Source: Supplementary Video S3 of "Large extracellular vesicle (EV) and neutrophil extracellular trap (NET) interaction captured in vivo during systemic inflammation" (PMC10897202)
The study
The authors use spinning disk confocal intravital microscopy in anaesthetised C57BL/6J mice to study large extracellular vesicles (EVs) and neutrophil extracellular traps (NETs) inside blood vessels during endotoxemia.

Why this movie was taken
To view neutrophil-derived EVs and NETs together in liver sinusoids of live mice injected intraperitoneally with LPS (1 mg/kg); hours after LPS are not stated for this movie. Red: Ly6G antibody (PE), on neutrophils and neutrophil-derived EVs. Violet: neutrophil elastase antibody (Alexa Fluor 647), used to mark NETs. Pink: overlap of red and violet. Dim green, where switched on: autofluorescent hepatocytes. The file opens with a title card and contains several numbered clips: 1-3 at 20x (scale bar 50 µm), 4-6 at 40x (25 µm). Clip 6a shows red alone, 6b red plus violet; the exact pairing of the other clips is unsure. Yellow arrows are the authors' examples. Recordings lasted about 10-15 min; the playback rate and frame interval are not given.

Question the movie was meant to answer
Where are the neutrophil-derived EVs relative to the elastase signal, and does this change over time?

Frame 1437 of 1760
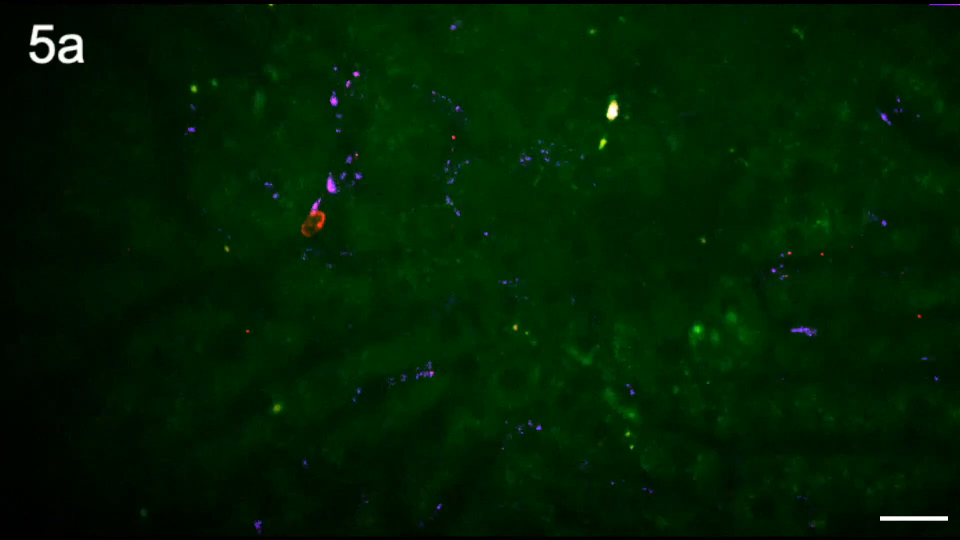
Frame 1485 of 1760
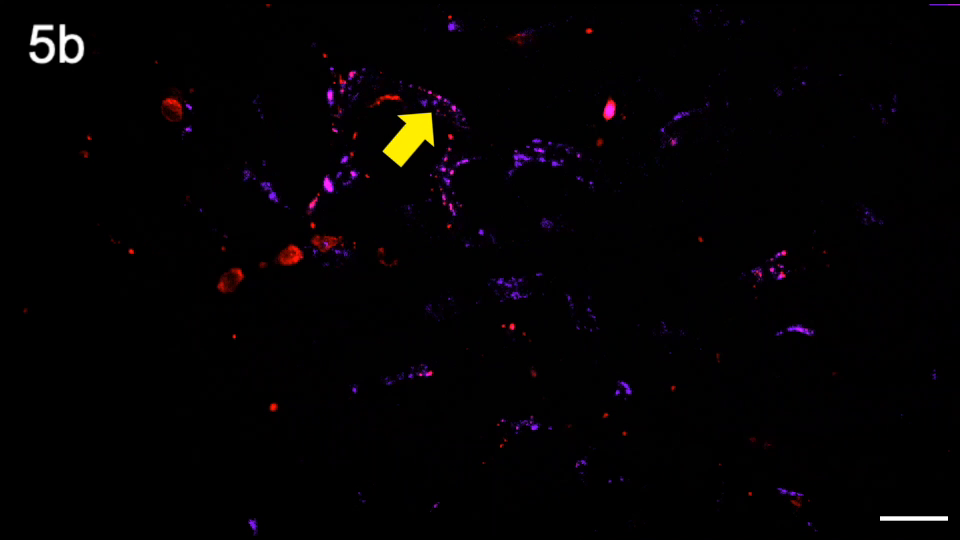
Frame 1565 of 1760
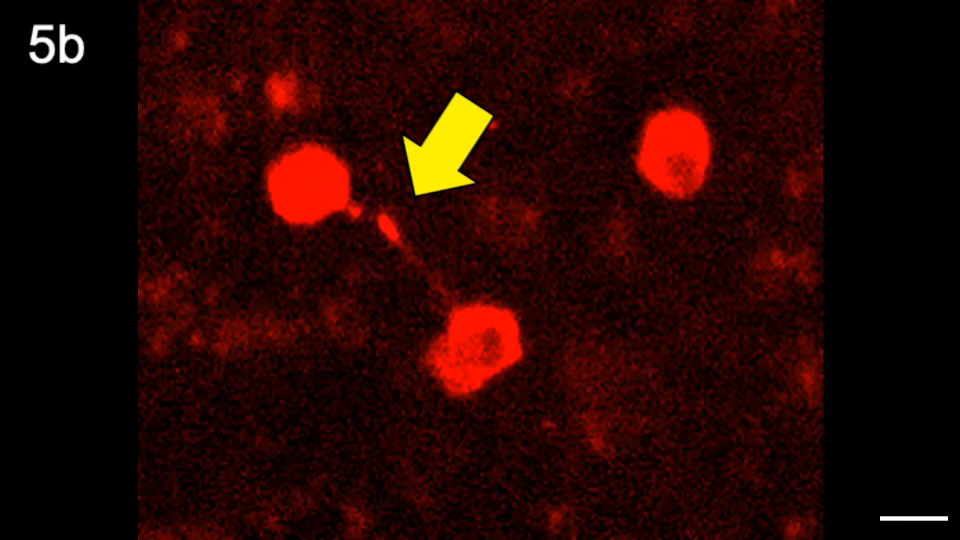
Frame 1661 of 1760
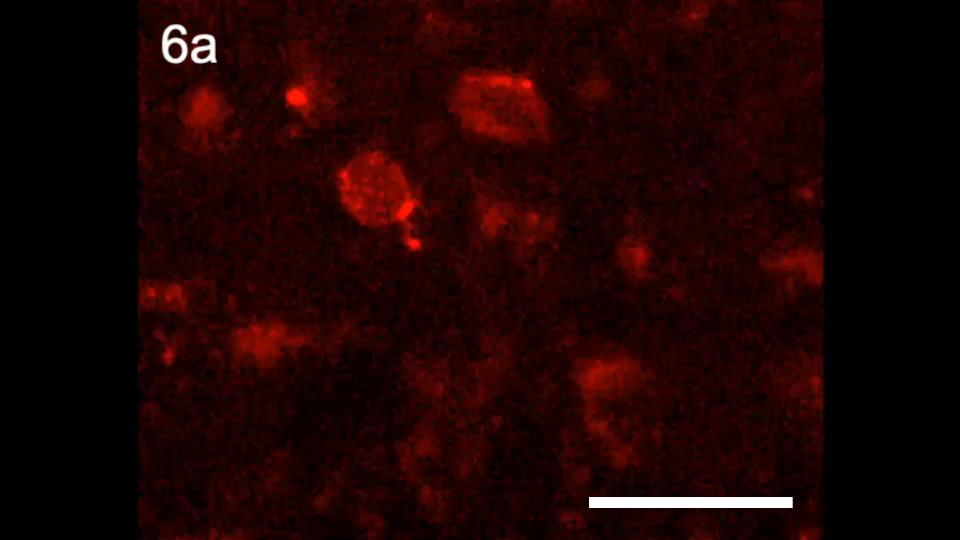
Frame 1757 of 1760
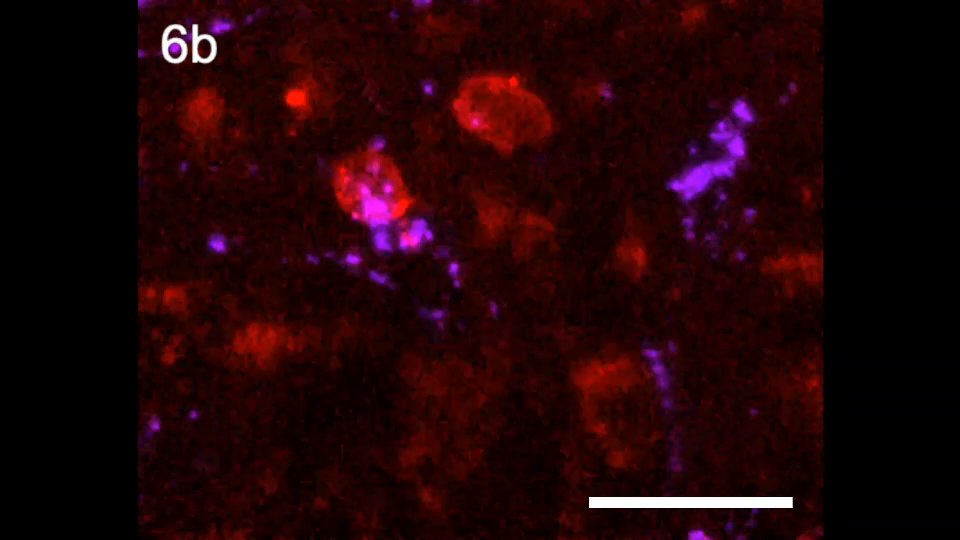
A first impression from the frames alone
A membrane bead at the end of one neutrophil's thread ends up moving with a second neutrophil. Seen: a Ly6G thread from the lower neutrophil reaches an elongated bead separated by a gap from a bud on the upper neutrophil. The thread then shortens, and the bead stays near the upper cell, becomes joined to it by a thin stalk and moves with it across a fixed elastase patch. Known: migrating neutrophils can leave tail membrane behind. Inference: membrane may pass from cell to cell, a shared tether may break, or the upper cell's own protrusion may only have touched the other cell's tail. In any of these cases the bead overlaps elastase without being trapped in it, so static overlap would be misread here.

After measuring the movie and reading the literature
One bead leaves a thread, follows another neutrophil
In one event in one endotoxemic mouse liver, a membrane bead at the end of one neutrophil's thread separated from that thread, moved close to a second neutrophil and then travelled with it across a stationary patch of elastase, so here overlap with elastase did not mean the bead was trapped; which cell made the bead is untested.

What cannot be settled comes first. Both neutrophils carry the same Ly6G label and there is no z-stack, so which cell made the bead, and whether membrane passed between cells, is untested. Everything below is one event in one recording; clips 6a and 6b are the same footage.

Two neutrophils in a liver sinusoid draw apart. A thread from the lower cell runs into an elongated bead; a dark gap lies between the bead and a bud on the upper cell. At frame 1579 the thread parts from the bead and its tip recedes. The bead does not snap back at once: until 1588 it moves slightly away from the upper cell (82.5 to 89.5 px). Then, within one three-frame step, it comes 13 px closer, the largest of 33 steps, while a nearby spot and the elastase hardly move. Afterwards a bright stalk is visible, and from 1615 to 1660 cell and bead travel 4.6 and 3.9 µm the same way over stationary elastase, 7-8 µm apart. This shared travel is a trend; step-to-step agreement is weak (r 0.34-0.45).

The first reader's observation holds. Of the interpretation, one part is supported for this single bead: overlap with elastase did not mean being fixed in it. The authors caption this clip as EVs anchoring in NETs just after secretion. The bead still overlaps some violet near the end, but it has moved relative to the patch with a cell. This does not overturn their area counts (Fig. 3), though static overlap cannot separate the two cases.

The mechanism is inference. A tether shared by two separating cells that failed on one side is my leading account, about 50%. The delayed jump weakens a simple elastic recoil, the early gap is as dim as the glow of saturated objects, and focus drift could reveal a stalk. The upper cell's own protrusion, capture of the other cell's bead, and projection remain possible.

No second hand-over was found in 0 of 4 other movies, sampled. In S4, one neutrophil leaves another and the beads stay behind.

The ingredients are known: neutrophil migrasomes in mouse liver with the same marker, and engulfment by neighbours (nearest opened paper); tethers that break or stay on the cell. What is left as new is the observed sequence in this one clip. I checked Figs 2-5 and Supplementary Fig. S6; none shows it. It is a modest new case of a known kind, useful mainly for rereading this clip.

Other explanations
(a) The bead is the upper cell's own protrusion and the other cell's thread only touched or overlay it: about 25%. For: bud, bead and cell line up, early shared trend. Against: early bead tapers into the lower thread.
(b) Bead made by the lower cell, detached, then captured by the upper cell: about 15%. For: initial continuity with the lower thread; resolved dip; the bead moves away from, then towards, the upper cell, as a briefly free or still-tethered bead might. Against: no ownership marker; no demonstrated free phase.
(c) Projection or focus effect, no true link: about 10%. For: weak step correlation, saturation, fading cells. Against: shared travel at near-constant separation while local elastase moved only with drift.
(d) Authors' reading for this clip, an EV anchoring in a NET: not supported by the bead's net movement, although it still overlaps violet at the end.

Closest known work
Nearest opened: PMC11473597 (passages), migrasome review: Ly6G-PE neutrophil migrasomes imaged in mouse liver, beads at tips of retraction fibres, engulfment by neighbouring cells. Same marker, organ and shapes. Left as new: only the live sequence in one clip of a bead passing from one neutrophil's thread to travel with another, over elastase.
PMC8230032 (opened, passages): neutrophil tethers bear load, break at varied points, detached tethers may stay on the cell as slings; cell to substrate, not cell to cell.
PMC7806483 (opened, passages): elongated uropods detach as trails; mostly in vitro.
PMC10431918 (opened, passages): uropod detachment in vivo; no neutrophil-to-neutrophil passage in what was read.
PMC4928115 (not opened, abstract): tether to sling transition. PMC4892539 (not opened, abstract opening): membrane transfer from mononuclear cells to neutrophils. Source ref 44 was not identified or read and could be closer.

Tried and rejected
Tissue drift as the cause of bead movement: rejected (elastase and a nearby spot do not make the jump).
Splice at the jump: not supported (a check differences ordinary; a check elastase step 0.1, 0.4 px).
My first wording, a recoil straight after the break: withdrawn; the bead first moved away and the jump came later.
My first use of r = 0.98 as proof of co-movement: downgraded; step correlation is 0.34-0.45.
Bridge before the break: undecided because of glow.
Second hand-over: none in sampled S2, S4, S5, S6.
Literature searches gave no match.

